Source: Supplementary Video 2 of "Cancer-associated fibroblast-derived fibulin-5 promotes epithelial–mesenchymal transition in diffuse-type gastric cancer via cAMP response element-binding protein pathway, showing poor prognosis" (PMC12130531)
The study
The authors grow human diffuse-type gastric cancer cell lines alone or together with fibroblasts isolated from patients' tumours (CAFs) or from the paired normal gastric tissue (NAFs), and test what the fibroblasts and their fibulin-5 do to the cancer cells.

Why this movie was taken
It is one of five live-cell movies used to compare cancer cell movement between culture conditions. Here GFP-expressing MKN-45 cells share a well with NAFs; cancer cells and fibroblasts were mixed at 5:1 (the order of the ratio is not spelled out). Single panel, grey digital phase contrast, 20x objective, Operetta CLS. The supplement says migratory cells were visualised by green fluorescence; the multicoloured patches and lines are not explained and are probably software-drawn cell masks and tracks, with colours only separating objects. Images were taken every 30 min during a 96 h culture, but the interval between the 31 movie frames is not stated. No clock or scale bar is visible.

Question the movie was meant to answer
How do MKN-45 cells move, and how fast, when cultured with fibroblasts from normal gastric tissue?

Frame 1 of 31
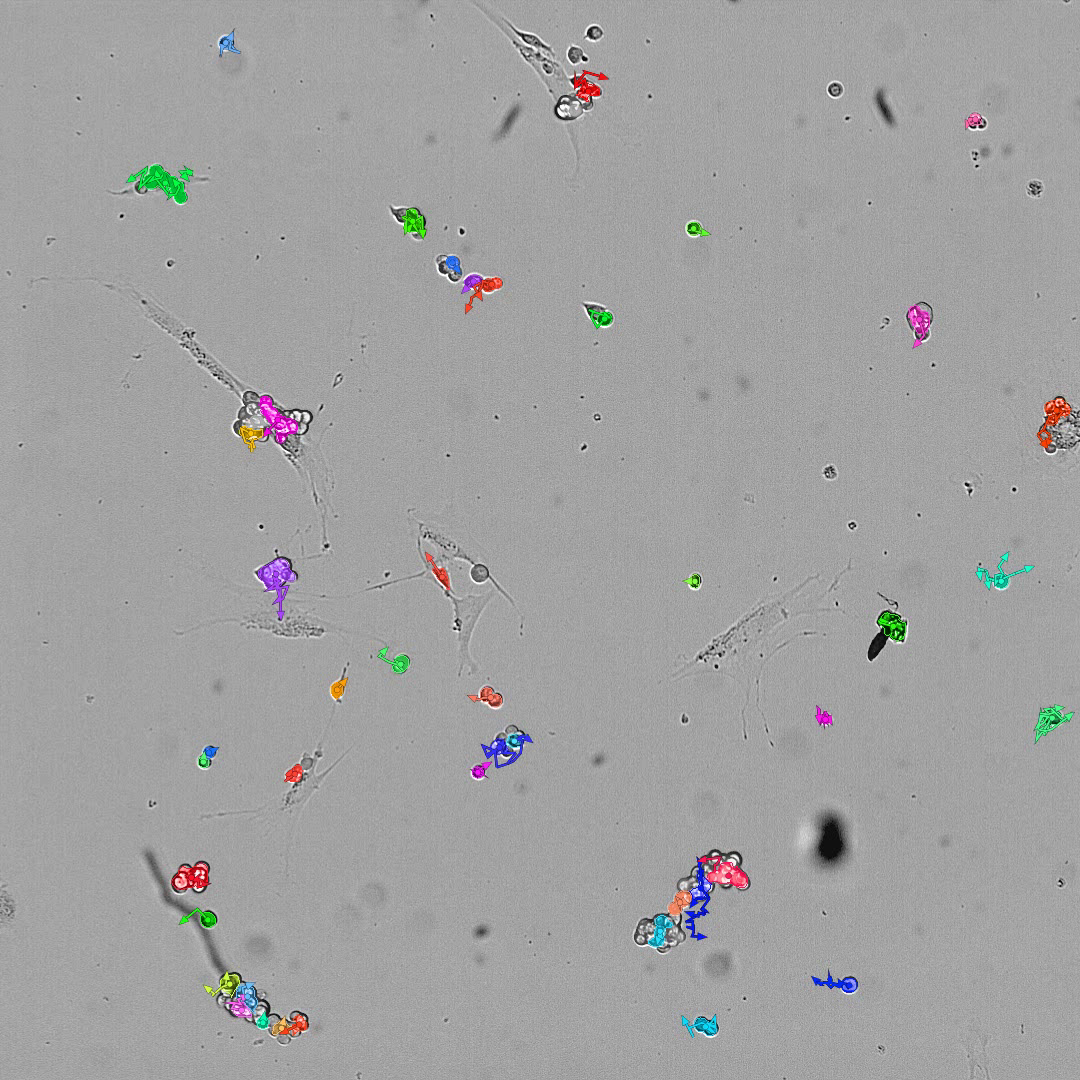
MKN-45 gastric cancer cells are sitting on the dish as rounded single cells and small clumps among a few widely spread fibroblasts from normal stomach. MKN-45 comes from a poorly differentiated tumour and is known to grow loosely attached (PMC2362351), which fits the compact, bright-edged bodies here, although a few cells have a tapered end that suggests local attachment. The NAFs are much larger and flatter, with granular cell bodies and long thin processes, as expected of cells that pull on their substrate through integrins and actomyosin. Round cells clearly outnumber them, so the 5:1 mix was probably five cancer cells per fibroblast.

Fibroblasts can influence cancer cells through secreted factors, deposited matrix such as fibulin-5, or direct contact. The movie tests how much MKN-45 cells move when the partner is a normal fibroblast. Culture is sparse, with much bare substrate; several clumps already rest on or against NAFs, while many cells are far from any, so both situations can be compared.

Movement cannot be judged from one frame. Paths are already drawn in this opening frame, so each probably shows what the software later followed for that object; most are short and jagged, hinting at limited, poorly directed displacement. Masks cover only part of some clumps, and one covers dark debris, so not every track is a single cancer cell.

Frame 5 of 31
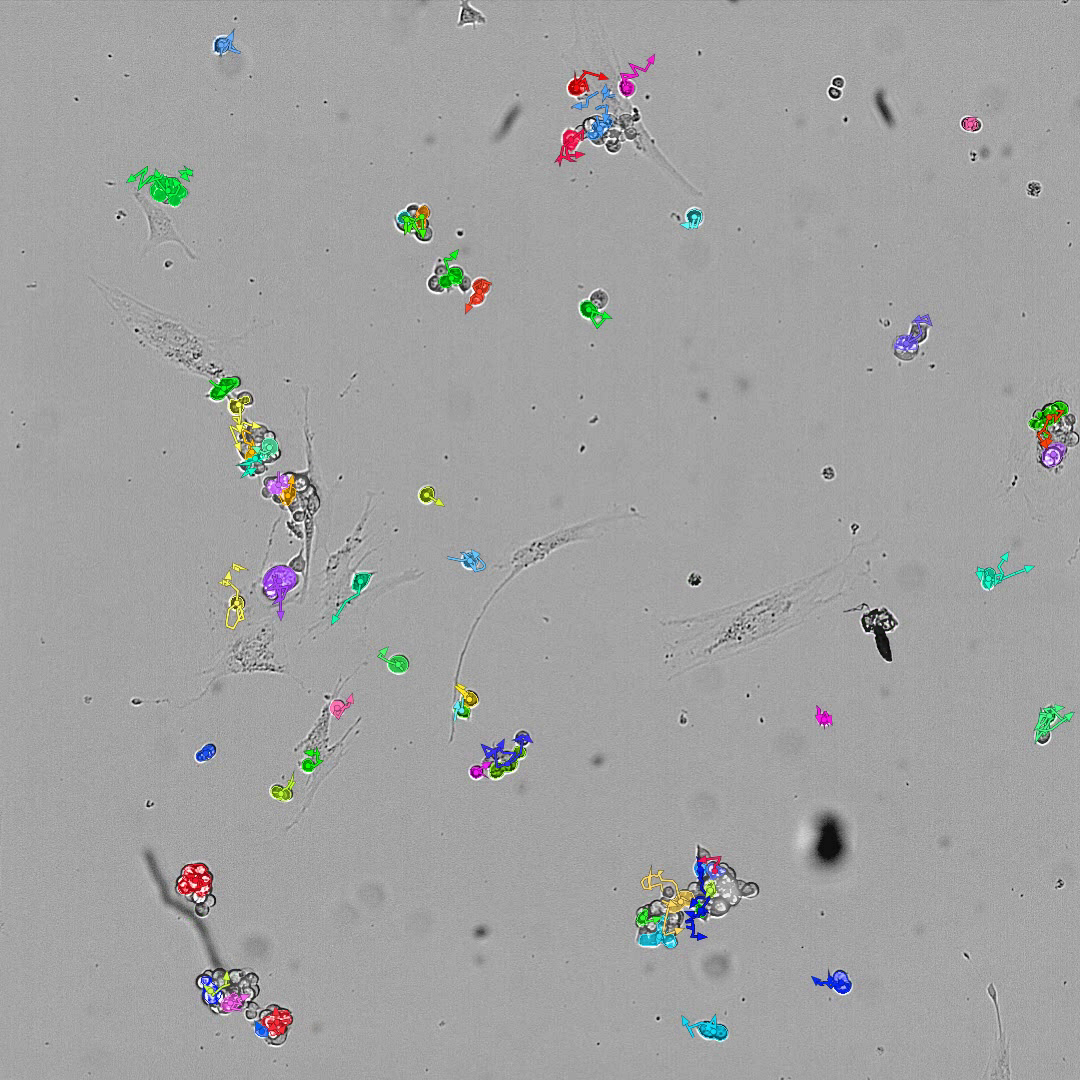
The normal fibroblasts are doing most of the travelling, and MKN-45 cells have so far shifted most where they touch one. Two NAFs that overlapped in mid-culture have separated, one stretching into a slim body with a long trailing process, probably through front protrusion and slow adhesion release at the rear. Cancer cells riding on the two were strung out as they parted, and some were left as round single cells on bare substrate. The trailing process reached a pair of cancer cells, which then shifted slightly and stayed alongside it. A compact clump on another NAF has been drawn out into a string of cells, suggesting passive transport or traction, although active crawling could contribute. Contact does not guarantee carriage: another NAF emerged from beside its clump and left it nearly in place.

Away from fibroblasts, most round cells barely moved, and two tapered ones rounded up, so their attachment was transient. One isolated cell turned dark and granular, probably dying.

Tracks come and go with their masks, so each probably summarises one software object's path, and lost identities fragment the motion.

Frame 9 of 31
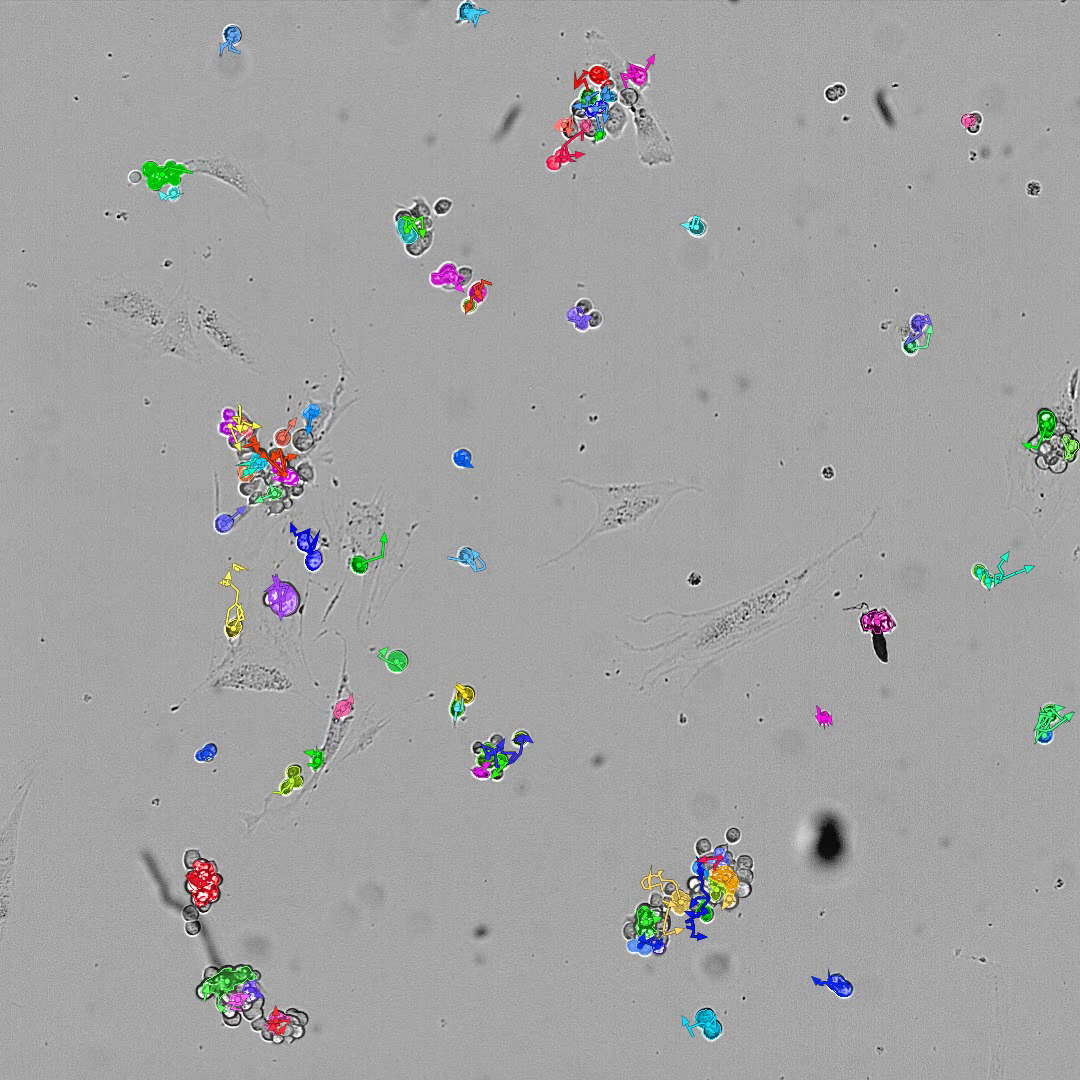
A normal fibroblast has rounded up and may have divided. The NAF at the upper end of the cancer-cell string pulled in to a compact, bright-edged body; flat cells then lay in its place, two granular ones with a smoother, thinner sheet between them. Loosened adhesions followed by respreading fit mitosis, but three cells are one more than a single division gives, so at least one was probably an overlapping neighbour, and simple contraction that uncovered neighbours is also possible.

The string had already begun shortening before that rounding, and it ended as one broad clump over another NAF. Release of traction and cell–cell cohesion could both contribute. Elsewhere NAFs moved without carrying cancer cells: one passed from one side of its clump to the other, leaving it nearly in place, and the mid-culture NAF withdrew its long process while the cancer pair stayed behind.

NAF contact is not required for movement: in two neighbouring clumps with no visible NAF, MKN-45 cells tapered, ventured outward and partly regathered, so they probably crawl themselves, with little net travel.

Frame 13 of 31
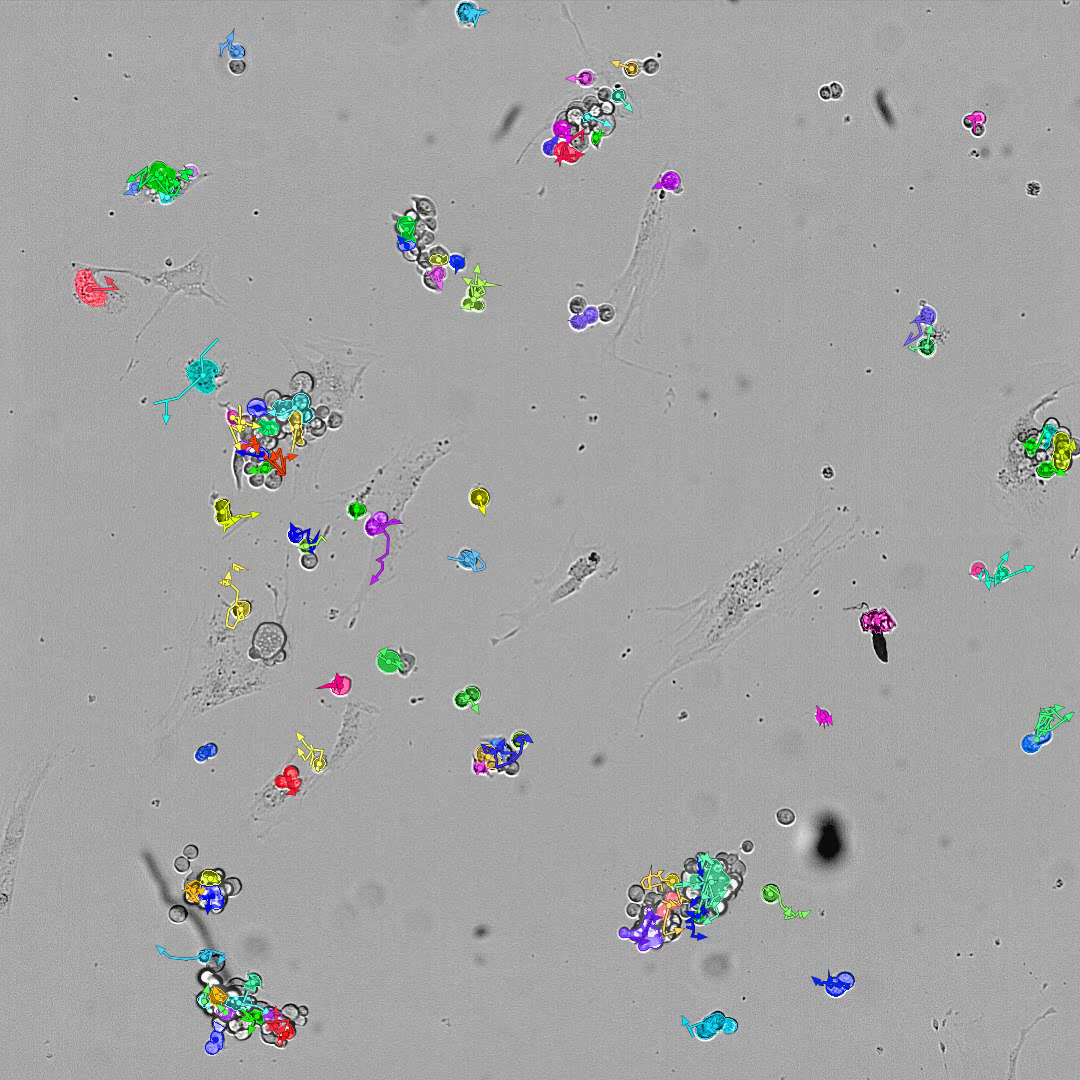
A normal fibroblast has just shown that its traction alone can move a passenger. The mid-culture NAF sent a long process to a dark, granular, probably dead body, then retracted and dragged it along as it shortened. That body could hardly crawl, so this is adhesion plus actomyosin contraction. Another NAF left the uppermost clump and stretched past a lone MKN-45 cell; that cell ended up at the NAF's trailing tip, displaced opposite to the NAF's travel, perhaps carried rearward on its surface.

Cancer cells also move without NAFs. One tapered, left its neighbours, rounded up and settled against a single cell, and two nearby clumps joined into a chain. Such short crawls followed by cohesion explain the small net travel. Beside the large NAF-associated clump, tapered cells strung out and then mostly regathered.

Masks now cover two compacted NAF bodies, so some tracks, including a long one, report fibroblasts. Their rounding could be contraction, mitosis or injury.

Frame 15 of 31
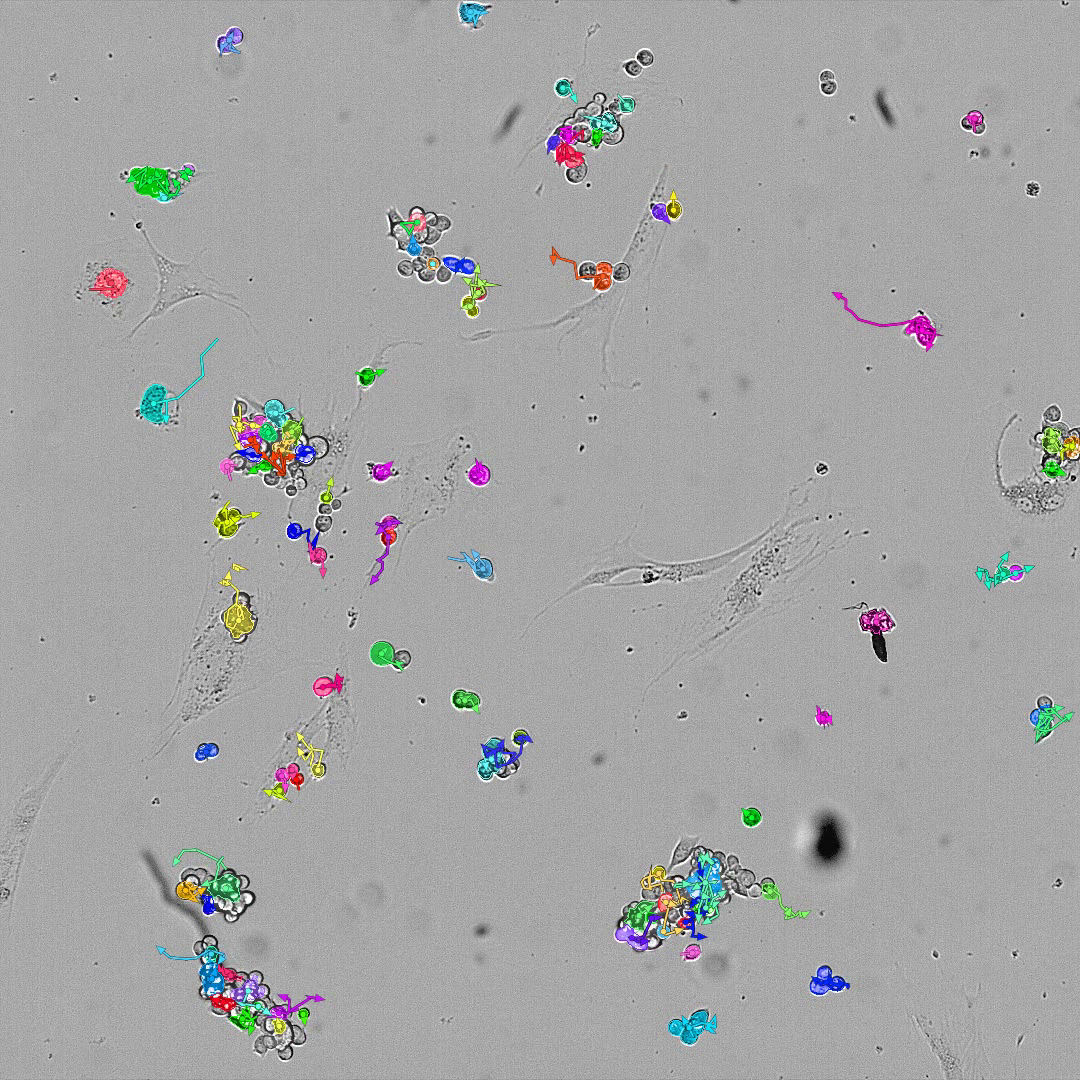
Normal fibroblasts are repolarising, and MKN-45 cells resting on them are being redistributed. The NAF under the large clump changed from a broad sheet to a slim, two-ended cell. One cancer cell now sits on its outer process, while others formed a string from the clump toward a small group below, later partly broken. Traction or carriage along the NAF surface fits, but active crawling could help. The tall NAF branched sideways as three or four neighbouring cells shifted up beside it. Its lone passenger has become two touching cells, so it probably divided, though a second cell's arrival is possible.

The mid-culture NAF respread alongside its larger neighbour, the dead body now over its middle, so contraction was one phase of a crawling cycle.

One of the compact bodies I took for NAFs kept travelling as a granular crescent, making mitosis unlikely; it may be a poorly spread fibroblast or another stromal cell. MKN-45 cells without visible fibroblast contact mostly moved little, though a chain bridged to a single cell beside the lower large clump.

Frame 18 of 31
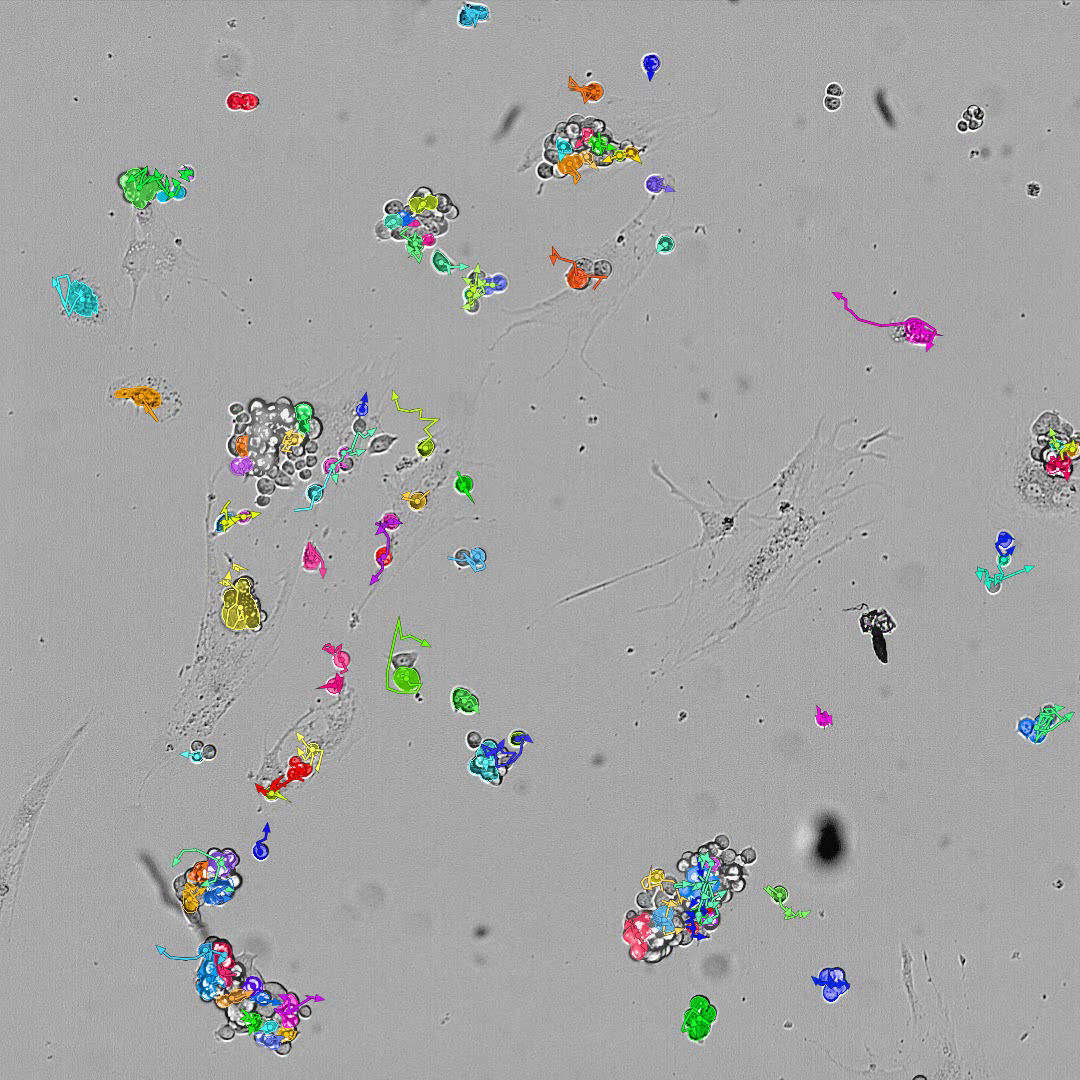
Cohesion is tightening the MKN-45 clumps, while cells on NAFs spread along their supports. The large NAF-associated clump became rounder, its inner cell borders less distinct, as cells outside it tapered and lined up along the adjacent NAF. That shape favours active crawling with the fibroblast as a guide, though carriage may add to it. The lower large clump also rounded up; its chain to a single cell broke, leaving that cell behind, while a nearby free cell probably joined.

The mid-culture NAF pulled its body toward its neighbour, leaving a long, thin process behind. The dead body travelled with it, and a second dark body was probably gathered nearby, again pointing to fibroblast traction. The star-shaped NAF reached a clump without displacing it much.

One pair far from visible fibroblasts shifted several cell diameters between consecutive frames, then stopped: probably weak attachment and passive slipping, so track length can overstate motility.

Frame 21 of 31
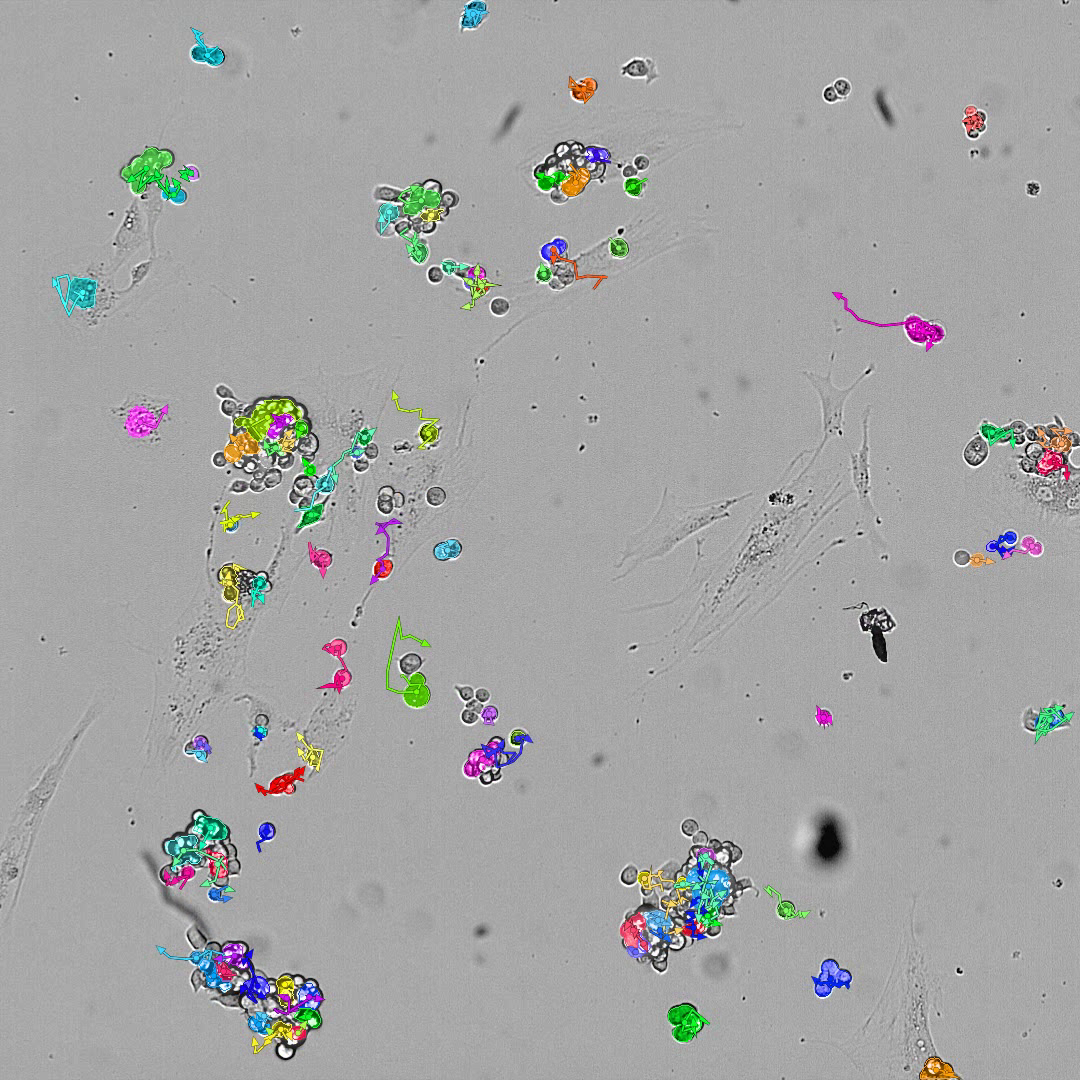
Normal fibroblasts have repolarised, and one may have divided. Near the upper end of the large mid-culture NAF, a fan-shaped fibroblast contracted into a bright spindle with a long tail, and two slim cells then lay close together. The spindle shape fits retraction as well as mitosis, and the crowded overlap leaves the second cell's parentage uncertain. The two dark bodies ended up close together on the large NAF, consistent with continued transport.

Below the uppermost clump, a NAF gathered its branches into one long tail as its sheet extended the other way. The MKN-45 group and the lone cell on it shifted tailward by about two to three cell diameters, supporting my guess of rearward carriage, probably by coupling to retrograde actin flow.

The large NAF-associated clump did not keep tightening, as my last note implied: tapered cells ventured from its edge and partly rounded up again, so cohesion competes with brief crawling. A clump below it opened, exposing a vacuole-filled core that may be dying. Away from visible NAFs, the pair that had slipped before has come most of the way back, still rounded, as expected of a loosely held pair drifting rather than crawling. A small cell group grew to about five, by division or joining.

